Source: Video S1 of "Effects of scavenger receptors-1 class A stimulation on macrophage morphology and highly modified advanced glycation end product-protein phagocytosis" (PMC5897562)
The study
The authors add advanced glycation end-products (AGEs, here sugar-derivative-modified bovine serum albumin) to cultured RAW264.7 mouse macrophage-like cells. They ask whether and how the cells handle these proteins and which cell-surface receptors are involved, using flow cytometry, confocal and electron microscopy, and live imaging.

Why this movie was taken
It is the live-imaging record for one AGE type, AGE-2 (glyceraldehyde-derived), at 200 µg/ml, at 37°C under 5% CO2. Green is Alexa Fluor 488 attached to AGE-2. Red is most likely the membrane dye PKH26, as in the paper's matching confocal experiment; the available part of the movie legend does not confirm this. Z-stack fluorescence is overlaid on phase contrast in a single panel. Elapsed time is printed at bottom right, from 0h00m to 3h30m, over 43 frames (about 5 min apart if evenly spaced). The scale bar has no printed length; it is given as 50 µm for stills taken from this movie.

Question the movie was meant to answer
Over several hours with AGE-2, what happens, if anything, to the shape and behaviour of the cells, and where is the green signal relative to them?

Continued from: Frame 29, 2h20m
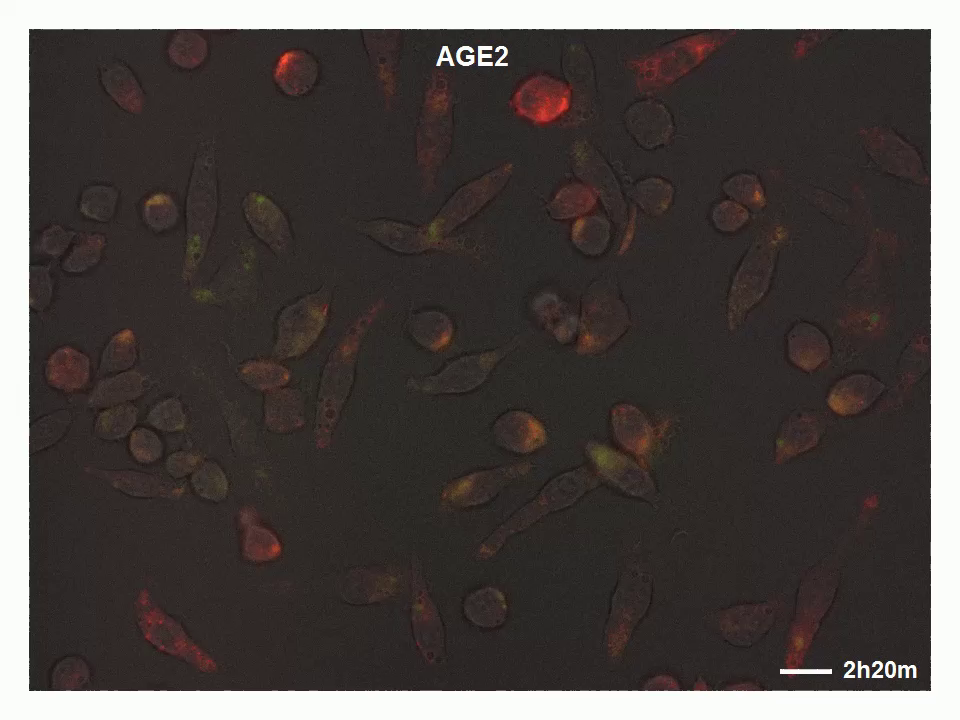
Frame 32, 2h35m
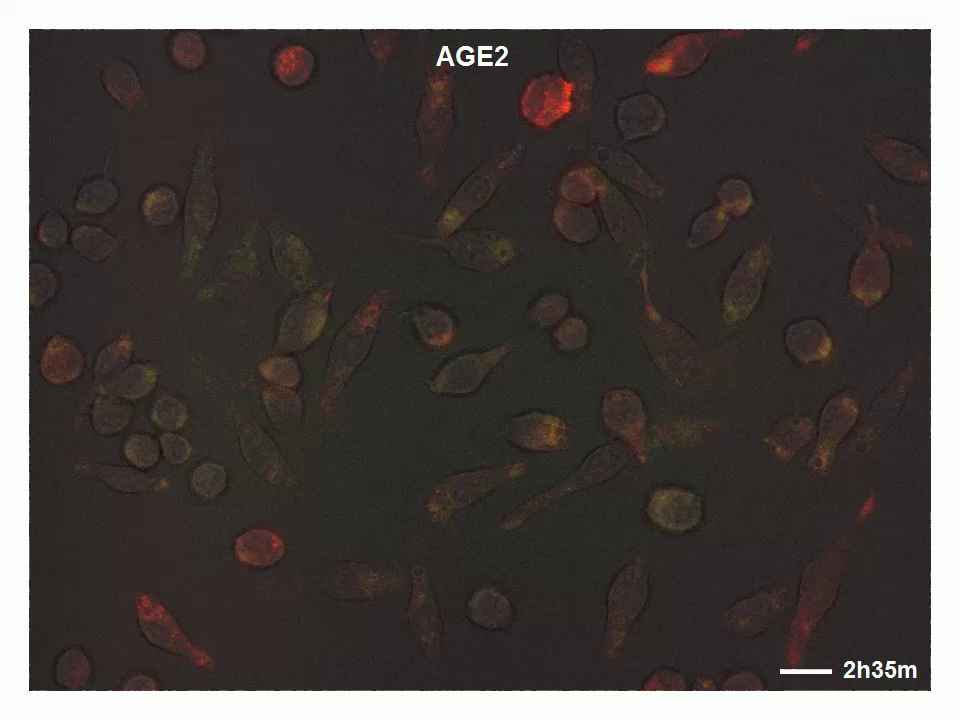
The macrophages keep accumulating AGE-2, and the cargo is carried and redistributed as they move. The cell beside the earlier knobbly cluster draws out a long neck by 2h25m, then crawls away behind a thin, lacy front. AGE-2 and membrane-dye signal lies in its tail and where the tail joins the body, as expected if vesicles lag behind the advancing sheet, though surface clusters swept rearward would look similar.

The strongly AGE-2-positive cell pulls away from its neighbours and rounds up by 2h35m, and its one-sided patch becomes more diffuse. Loss of a perinuclear endosome cluster could do this, perhaps before mitosis, but thickening alone might suffice. Conversely, a nearly stationary round cell at right gains a bright edge patch, so local build-up does not need crawling.

The knobbly cluster resolves into two smooth, round cells by 2h30m, which favours division with transient blebbing over the apoptotic fragmentation I considered earlier.

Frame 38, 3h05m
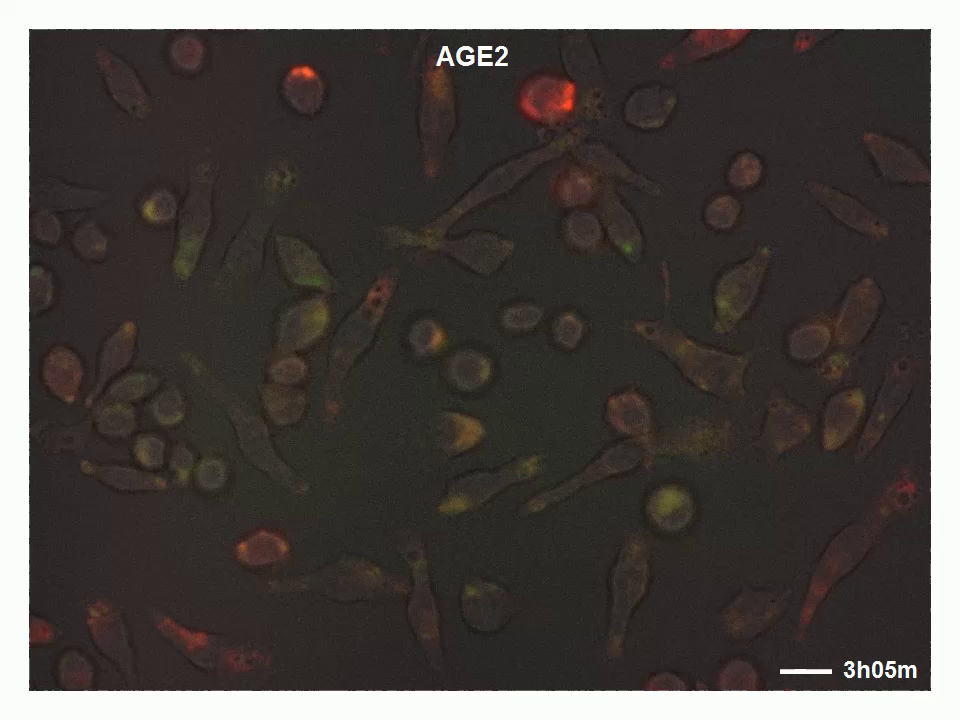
The macrophages keep accumulating AGE-2, with more deposits across the population and strong local concentration in some cells, while still changing shape. In the cell beside the touching round pair, AGE-2 signal appears near the vacuoles of its lower process by 2h50m. As that process shortens, the signal ends as a compact spot at the tip, largely free of membrane dye. This fits vesicles fusing or crowding into late endosomes or lysosomes, though a surface aggregate remains possible. Near the upper left, AGE-2 also surrounds vacuoles at one cell's end, while the adjacent spindle brightens at its tip.

Extension can do the opposite: the spindle below the brightest cell lengthens its lacy end, and its formerly distinct AGE-2 patch spreads into faint puncta. A central elongated cell instead rounds by 2h45m and stays round.

The large round AGE-2-positive cell regains a dense patch by 2h45m and brightens overall without dividing, so the earlier diffuse signal was reversible and the suggested approach to mitosis is unsupported. Its AGE-2 fills one side beside a darker rounded area, possibly the nucleus, which fits cytoplasmic vesicles better than surface clusters.

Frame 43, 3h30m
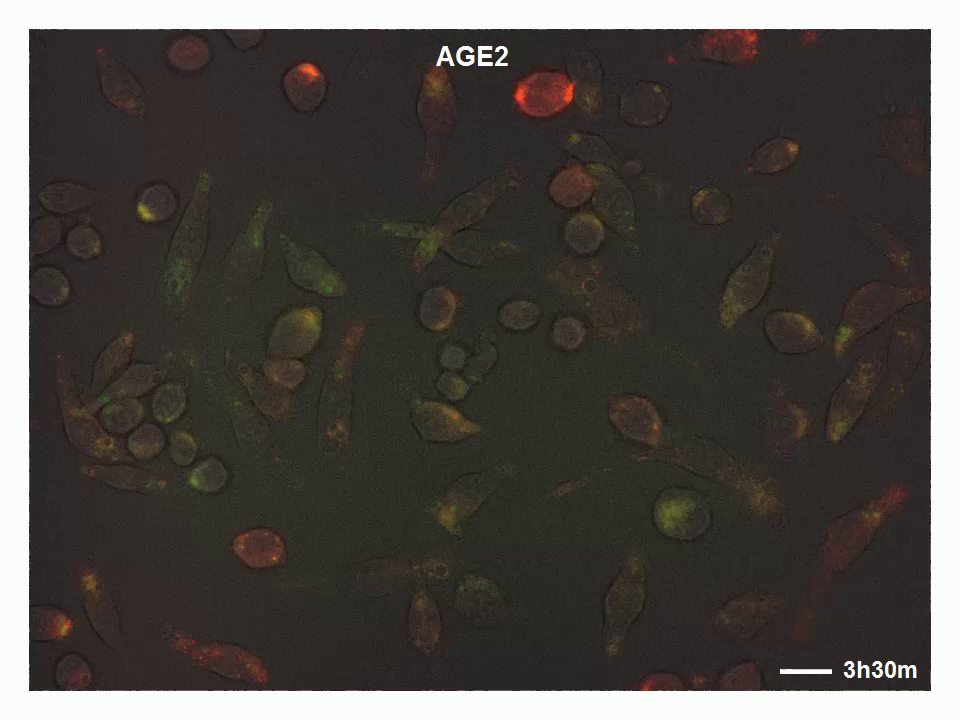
The macrophages are still crawling and dividing while they hold AGE-2 as puncta and patches in most cells. A central round cell splits by 3h15m into three lobes, which persist to 3h30m as two small round bodies and one irregular, flattening body. This could be a three-way (tripolar) division, which occurs in transformed lines, though apoptotic fragmentation is not excluded. AGE-2 signal is strongest in one body, so cargo may be shared unequally.

The long spindle near the brightest cell withdraws its far end by 3h10m, then pushes its opposite end past its neighbours, gathering AGE-2 puncta there. Right of centre, a broad cell thins into a vacuole-bearing sheet with only scattered puncta, while another advances into its fan area, leaving a dye-positive tail. Cell shape thus keeps redistributing the cargo, as expected for mobile endosomes.

The large round cell's patch again diffuses and returns without division. Endocytosis remains the likelier reading, but surface clusters and an AGE-2-specific effect on motility remain unresolved.

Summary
RAW264.7 macrophages crawl by pushing out an actin-rich front and contracting the body behind it, while endocytosis carries surface membrane, fluid and bound protein inward. At 0h00m most cells are compact, with no detectable AGE-2. By 0h15m some flatten and migrate, and by 0h45m more than half of the isolated cells are clearly elongated, many with lacy, ring-filled fans; the proportion then stays near half. These changes reverse: cells spread, crawl, retract and round up again, often within five to ten minutes and out of step with neighbours. Several round cells divide, the first clearly at 0h50m–0h55m.

AGE-2 becomes detectable in one round cell at 1h10m, in a few by 1h15m, and as one-sided patches in several cells at 1h25m. By 2h20m it occupies roughly two-thirds of the cells, both rounded and elongated, with some puncta distinct from the membrane dye (probably PKH26). By 3h30m about nine in ten carry puncta or patches, which concentrate, disperse and shift as cells reshape. This behaviour fits gradual endocytosis and gathering of cargo in endosomes or lysosomes, although those compartments are not labelled.

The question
The movie answers it partly. The macrophages change from mostly compact cells (0h00m) to a mixed population with many elongated, vacuole-bearing, migrating cells (0h45m, 1h25m), and they remain mobile to 3h30m. AGE-2 becomes associated with the cells, first as faint patches (1h10m–1h25m), then as brighter puncta and patches (2h20m, 3h30m), often at one end or near vacuoles. This favours internalisation, but merged depths cannot exclude surface clusters. The late rise in diffuse background also makes weak signal in thin cells uncertain. Elongation precedes detectable AGE-2. In the companion movie with AGE-3, cells carry visible AGE-3 within 15 minutes, yet most stay compact for the full 3h30m, so visible cargo alone does not produce elongation. That is a different AGE in a different dish, not an untreated or unmodified-albumin control, so neither movie proves that AGE-2 causes the shape change. No receptor is identified; elsewhere, antibody against scavenger receptor A reduced AGE-3 uptake by RAW264.7 cells (PMC7833212).

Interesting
First, elongation and crawling begin about an hour before AGE-2 becomes detectable. Surface receptors could signal before visible cargo builds up, or the cells could simply be recovering from handling. The compact AGE-3 cells weaken handling as a full explanation if both dishes were treated alike, but the cause is unknown. Comparing untreated cells, unmodified albumin and receptor-blocked cells would test it.

Second, ring-like bodies fill many advancing fans, and AGE-2 later lies near some vacuoles (2h20m). Macropinocytosis could contribute to uptake; I am moderately confident some are vacuoles, less so about their origin. In RAW264 cells with light-activated Rac1, only about 30% of such cups became closed macropinosomes (PMC8203412), so a ring does not prove uptake. Fluorescent dextran, the macropinocytosis inhibitor EIPA and fast confocal imaging would test this.

Third, AGE-2 patches disperse and re-form, as in the large round cell right of centre, which does so without dividing while AGE-2 lies beside a darker rounded area, possibly its nucleus. Endosomes could be moving along microtubules, but cell thickening or focus could mimic this; confidence is low to moderate. Three-dimensional imaging with Rab7 or LAMP1 markers and nocodazole would separate these, and surface quenching would identify external AGE-2.

